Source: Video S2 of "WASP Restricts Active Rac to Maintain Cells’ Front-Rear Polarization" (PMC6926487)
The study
The authors ask what the CRIB motif of WASP, an activator of the Arp2/3 complex, does in living cells. CRIB motifs bind active Rac and Cdc42. They express normal or CRIB-mutated WASP in Dictyostelium cells lacking their own WASP (wasA−) and image them.

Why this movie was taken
To compare three versions of WASP during directed migration. All cells are wasA− and co-express LifeAct-mRFPmars2 (magenta, reports F-actin) and a GFP-tagged WASP (cyan); overlap looks white. Top: normal WASP (rescue). Middle: WASPΔCRIB, 14 residues of the CRIB core deleted. Bottom: WASPCRIB, two conservative substitutions (I173A, F179A). Both mutations were designed to prevent binding to active Rac. The asterisk marks the cell rear. One frame every 3 s; the printed clock runs from 00:00 to 00:57 (min:s). Scale bars 10 µm. Cells were probably filmed crawling under agarose towards folic acid; the caption says only directed migration.

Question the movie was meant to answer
Where are each version of WASP and F-actin in the moving cell, how do they relate to each other over time, and do the three versions differ?

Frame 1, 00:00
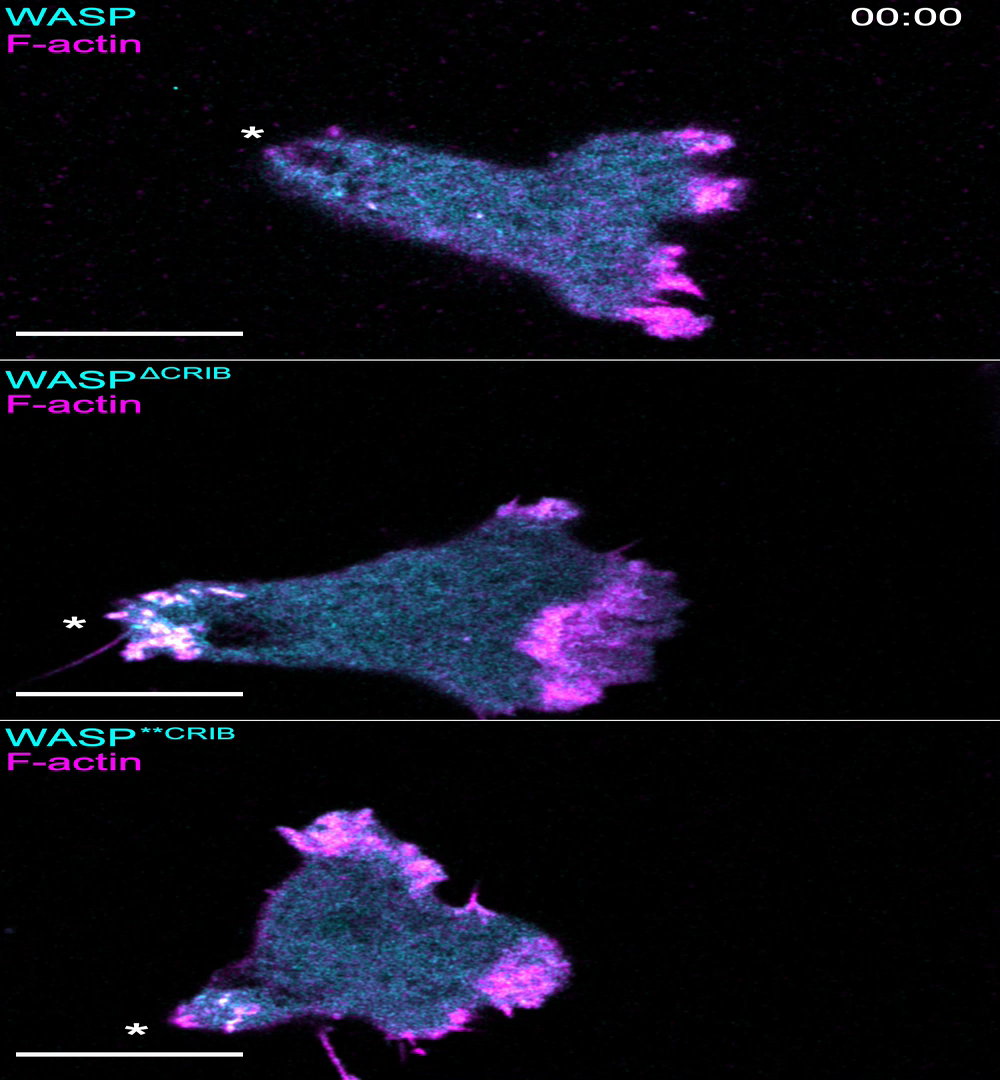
A migrating Dictyostelium cell moves by polymerising branched actin at its front while the rear contracts and lets go of the substrate. Arp2/3 builds those branches when a nucleation-promoting factor switches it on. From other work, SCAR/WAVE downstream of active Rac usually drives pseudopods, whereas WASP mostly triggers brief actin bursts at clathrin-coated pits. In the textbook model, a GTPase binding the CRIB motif releases WASP from autoinhibition. If so, the CRIB mutants should be poorly recruited or inactive, and this comparison tests that in cells with no WASP of their own.

All three cells are already polarised and make F-actin-rich protrusions, so neither mutation abolishes leading-edge actin assembly. Most WASP of each version is diffuse in the cytoplasm, with no distinct WASP puncta standing out in the frontal F-actin. The rears differ. The rescue cell has only a few small WASP spots and little F-actin there. The WASPΔCRIB cell has packed its tail with large patches where WASP and F-actin coincide, and the WASPCRIB tail holds a few smaller ones. The mutants can therefore still gather with actin, perhaps because CRIB binding limits or disperses WASP rather than simply recruiting it. One cell per version at one instant cannot show whether these patches persist.

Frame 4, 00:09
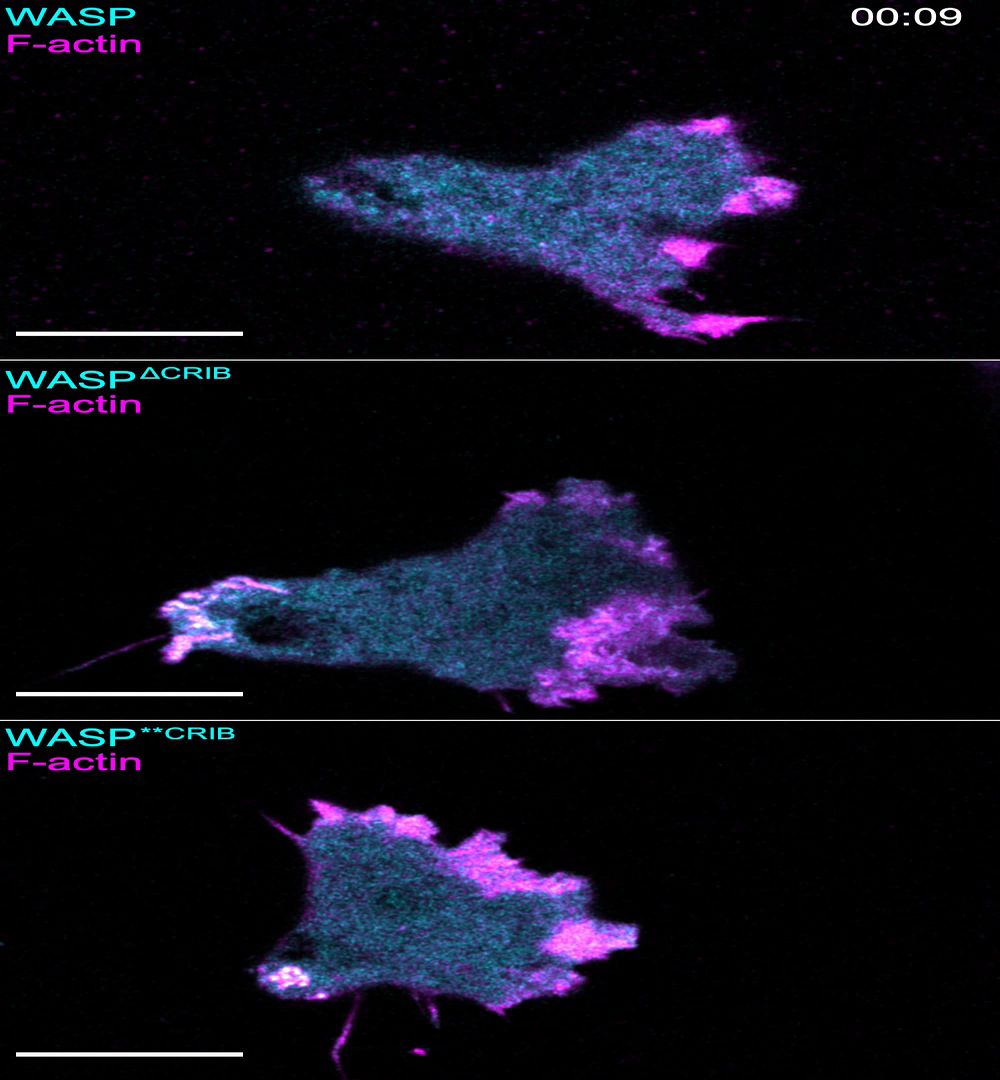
Normal WASP drives brief actin bursts, whereas both mutant versions stay with F-actin in the tail. In the rescue cell, a mid-body WASP spot holds its position while the cell advances over it. The spot shows WASP and actin together at first, is mostly F-actin by 00:06 and has nearly vanished by 00:09. That order and lifetime fit a clathrin-coated pit finishing internalisation, though clathrin is not labelled.

The WASPΔCRIB patches persist for all 9 s and travel forward with the retracting rear, and the WASPCRIB patches gather into a compact cluster as the tail shortens. Losing the CRIB interaction therefore does not prevent WASP from gathering with actin, but turnover at the rear looks impaired. Stalled pits could explain this; so could active Rac left unrestrained there, but Rac is not imaged.

All three cells still advance and pull in their rears, and F-actin protrusions remodel within seconds without distinct WASP puncta, consistent with SCAR/WAVE driving the front.

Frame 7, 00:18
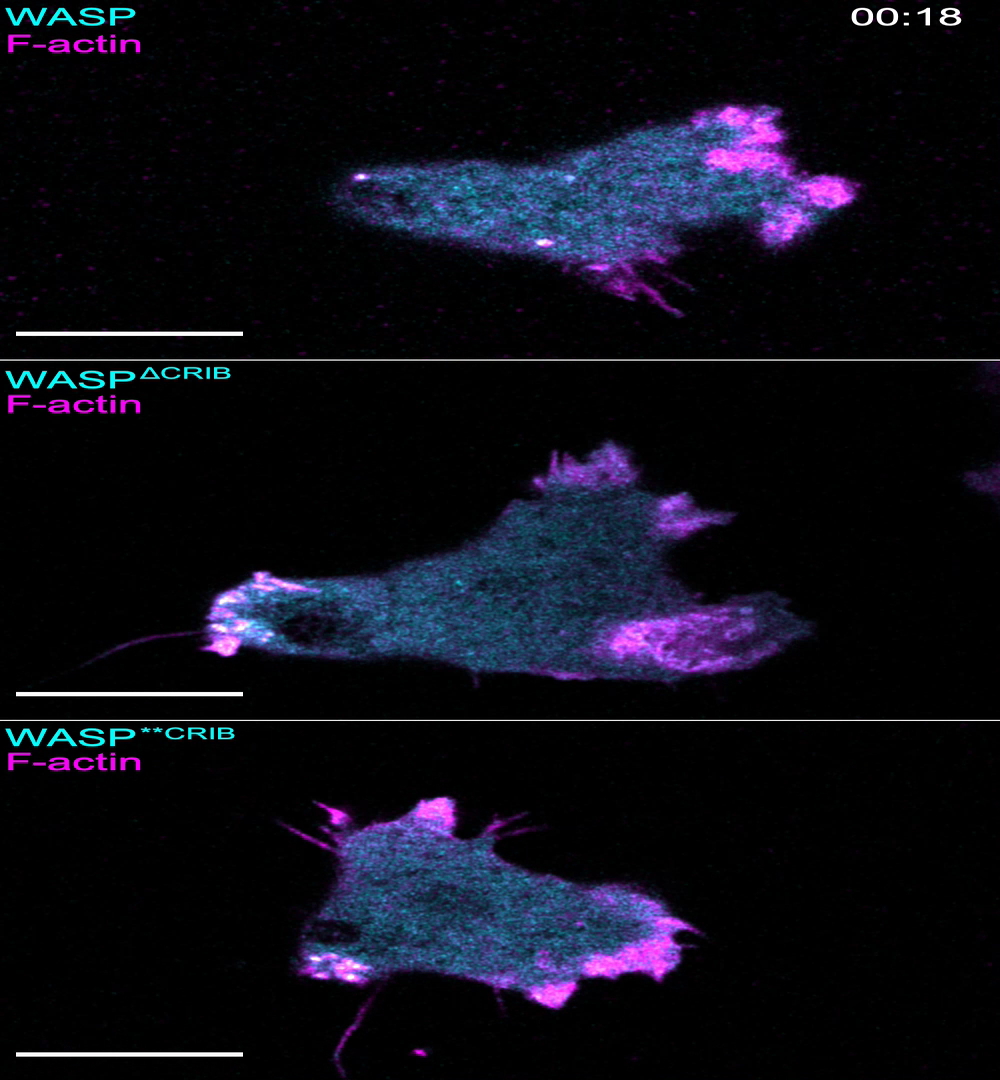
Normal WASP brings another small actin burst to a peak, while both mutants keep WASP and actin together at the rear. In the rescue cell, a spot on the mid-body flank is faint and already holds some of both signals at 00:09–00:12. Its WASP then rises at 00:15, and F-actin is strongest at 00:18. It stays nearly fixed to the substrate as the cell advances. WASP therefore peaks no later than F-actin, as expected at a clathrin-coated pit nearing internalisation, but 3 s sampling cannot show which arrives first. At 00:18 a second mixed spot lies on the opposite flank and another at the rear.

The WASPΔCRIB patches have now lasted at least 18 s, and the WASPCRIB cluster loosens into a row of spots without dispersing. Both travel forward with the tail. The three rears advance roughly 1.5–2 µm in 9 s, so the patches do not obviously hold the mutants back.

At the front, rescue and WASPCRIB side protrusions wither into thin spikes while others grow. WASPΔCRIB F-actin reorganises into a ring-like structure, perhaps a wave or cup, without obvious WASP enrichment.

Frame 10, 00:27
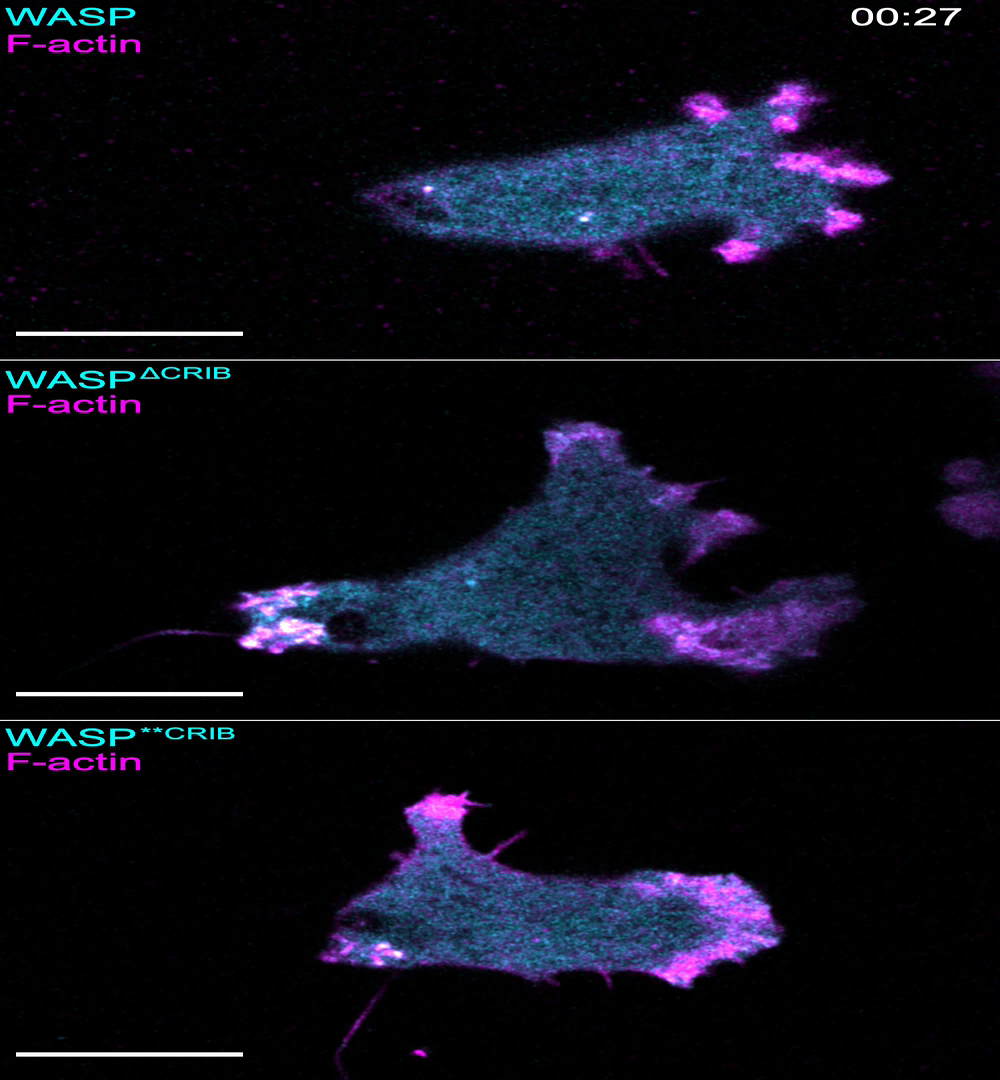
Normal WASP completes a burst in seconds, while the mutants keep their tail assemblies. In the rescue cell, the flank spot that mixed WASP and F-actin at 00:18 is F-actin with almost no WASP at 00:21 and gone by 00:24. The smaller mixed spot on the opposite side also becomes F-actin-rich before fading. By 00:27 two new WASP–actin spots have appeared, one mid-body and one near the rear. WASP leaves before actin disassembles, as expected if a clathrin-coated pit releases it after internalising.

The WASPΔCRIB patches, now at least 27 s old, spread into two bands along the tail. The WASPCRIB spots remain but look sparser. A faint mid-body WASPΔCRIB spot, visible since 00:15, has persisted for 12 s without clear F-actin, possibly a stalled pit or a vesicle.

WASPCRIB frontal protrusions merge into a broad, F-actin-rich lamella that advances about 4 µm, while the WASPΔCRIB ring opens into an extending protrusion. Neither front shows distinct WASP puncta, so vigorous protrusion does not need an intact CRIB motif.

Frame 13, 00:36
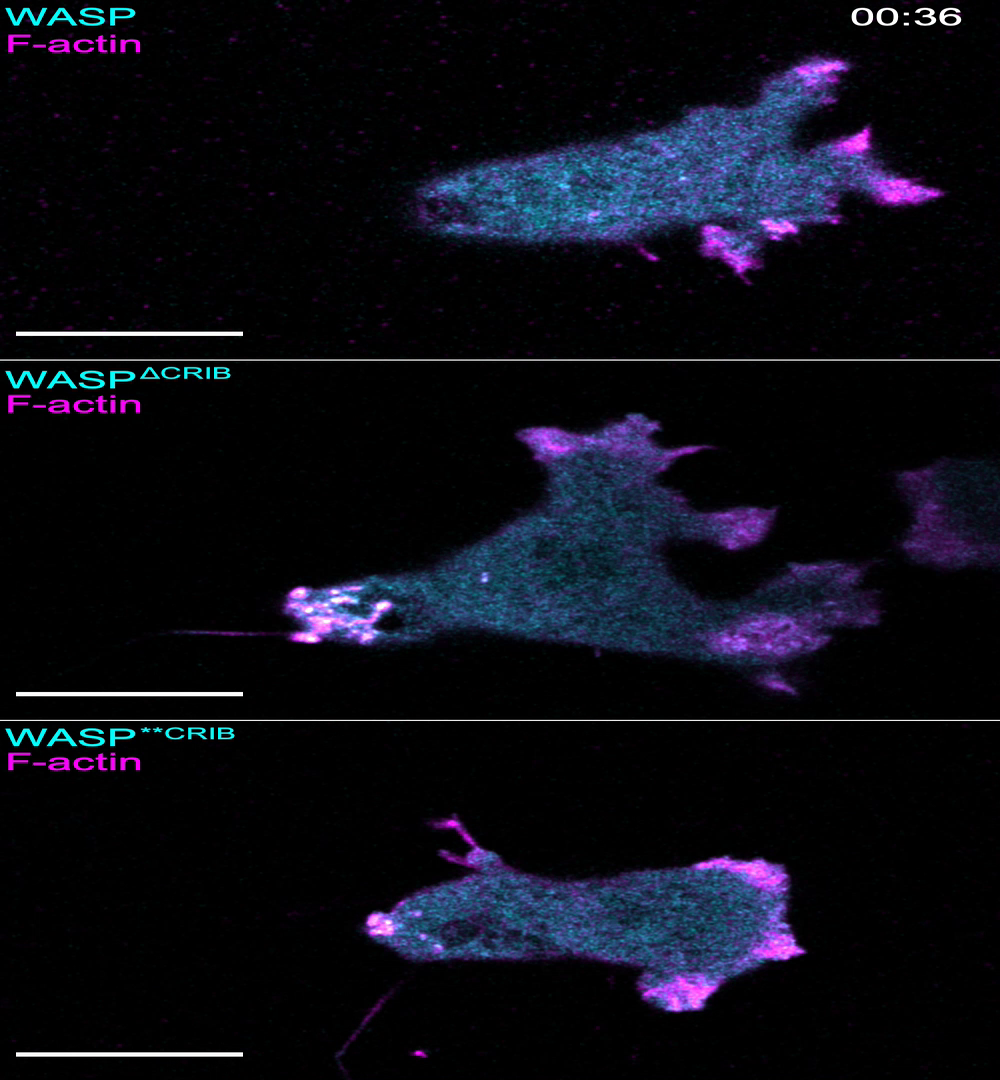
Normal WASP again leaves its bursts before the actin does, while the mutants' rear assemblies condense or hold on. In the rescue cell, the rear spot is lost soon after 00:27. The mid-body spot keeps WASP and F-actin through 00:33, and at 00:36 it is an F-actin spot from which WASP has largely gone. That repeats the order seen at the earlier spots, with a WASP phase of 6–9 s.

The WASPΔCRIB tail still carries a dense meshwork of WASP and F-actin after 36 s. Its mid-body spot, previously WASP-rich without clear actin, gains F-actin abruptly at 00:30 and resolves into two close puncta by 00:33. This weakens the idea that it is an inert vesicle: WASP lacking the CRIB core can probably still trigger actin there, but after a long delay. A second structure forming beside the first is also possible. In the WASPCRIB cell, bright tail spots dim after 00:30 while a compact actin-rich cluster forms at the rear tip, so some turnover may remain.

All three rears advance about 2 µm. The WASPCRIB lamella breaks into separate F-actin zones and gains only about 1 µm, and its side protrusion withers to thin fibres, again without distinct WASP puncta at the front.

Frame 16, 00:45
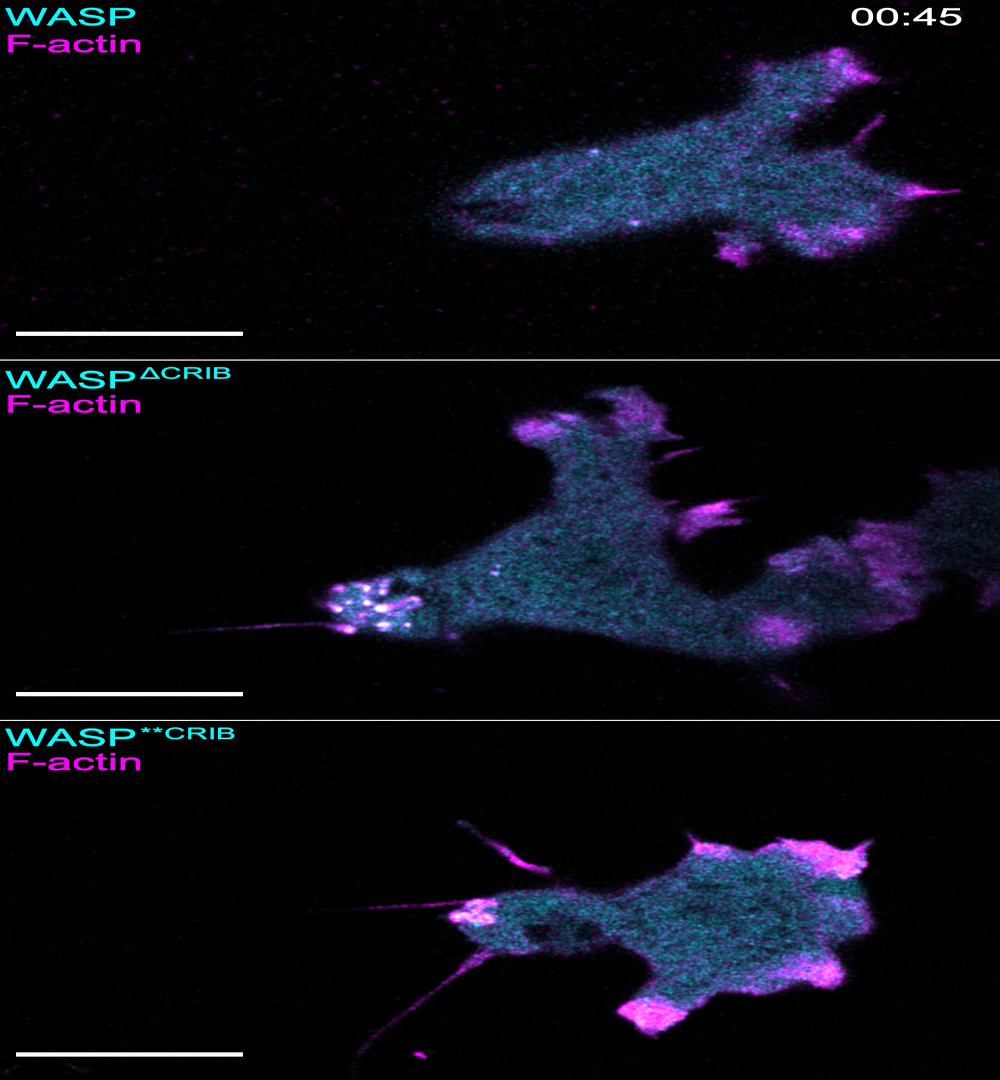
Normal WASP starts fresh, small bursts, while the mutant rear assemblies move with the retracting tails. In the rescue cell, the previous mid-body spot is gone by 00:39. Another, mostly F-actin with a little WASP, flashes in the mid-body at 00:39 and is gone by 00:42. One flank spot then appears by 00:42 and another on the opposite side by 00:45.

The WASPΔCRIB tail meshwork resolves into separate WASP–actin puncta and covers about a fifth less area by 00:45, the first hint of loss. Its mid-body structure has now lasted about 30 s and held F-actin for 15 s, longer than rescue bursts, supporting slow turnover or stalling rather than failed recruitment. The WASPCRIB cell loses its small cortical spots by 00:45 but keeps its rear-tip cluster. Its rear accelerates, covering almost 4 µm and drawing out retraction fibres, so the cluster clearly does not block retraction.

WASPCRIB frontal F-actin zones merge by 00:39, then fade centrally as the front gains about 3 µm. The WASPΔCRIB F-actin patch near its leading protrusion condenses and dims, while that protrusion reaches a neighbour. Neither front gathers distinct WASP puncta, again consistent with SCAR/WAVE-driven protrusion.

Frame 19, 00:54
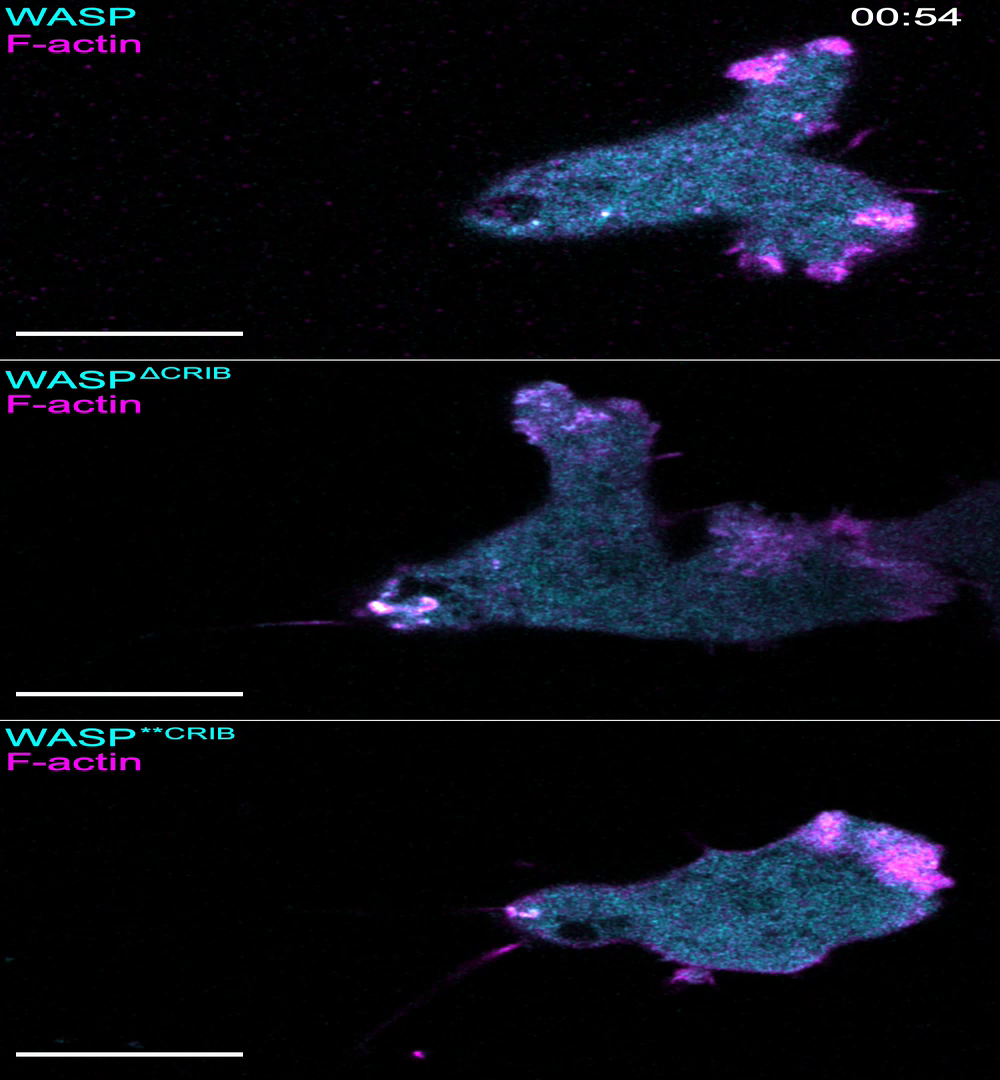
Normal WASP keeps turning over, while mutant WASP shrinks at the rear but does not clear. In the rescue cell, both flank spots of 00:45 are gone by 00:51. A more forward flank spot carries WASP and F-actin at 00:48 and is only F-actin at 00:54, and a bright mixed spot at 00:51 has lost its WASP 3 s later. Two fresh spots holding both signals appear farther back at 00:54.

The WASPΔCRIB tail loses roughly half its WASP–actin area after 00:45, relative to 00:42, as some puncta fade and others merge into a few thick structures. Its removal is therefore slow rather than absent, though a focus drift could contribute. Its mid-body pair creeps forward and has lasted about 39 s. The WASPCRIB cluster also shrinks but stays at the rear tip as the tail advances about 2.5 µm. The remnant of its old side protrusion fades, while two trailing fibres remain.

WASPCRIB lets another side protrusion wither and concentrates F-actin into one front, gaining about 3.5 µm. The WASPΔCRIB F-actin patch under its forward body vanishes by 00:48. In its side protrusion, two lobes close over a gap and a bright WASP–actin cluster appears there at 00:51, followed by scattered WASP puncta. The closure may be a cup sealing. Mutant WASP is thus not confined behind the front.

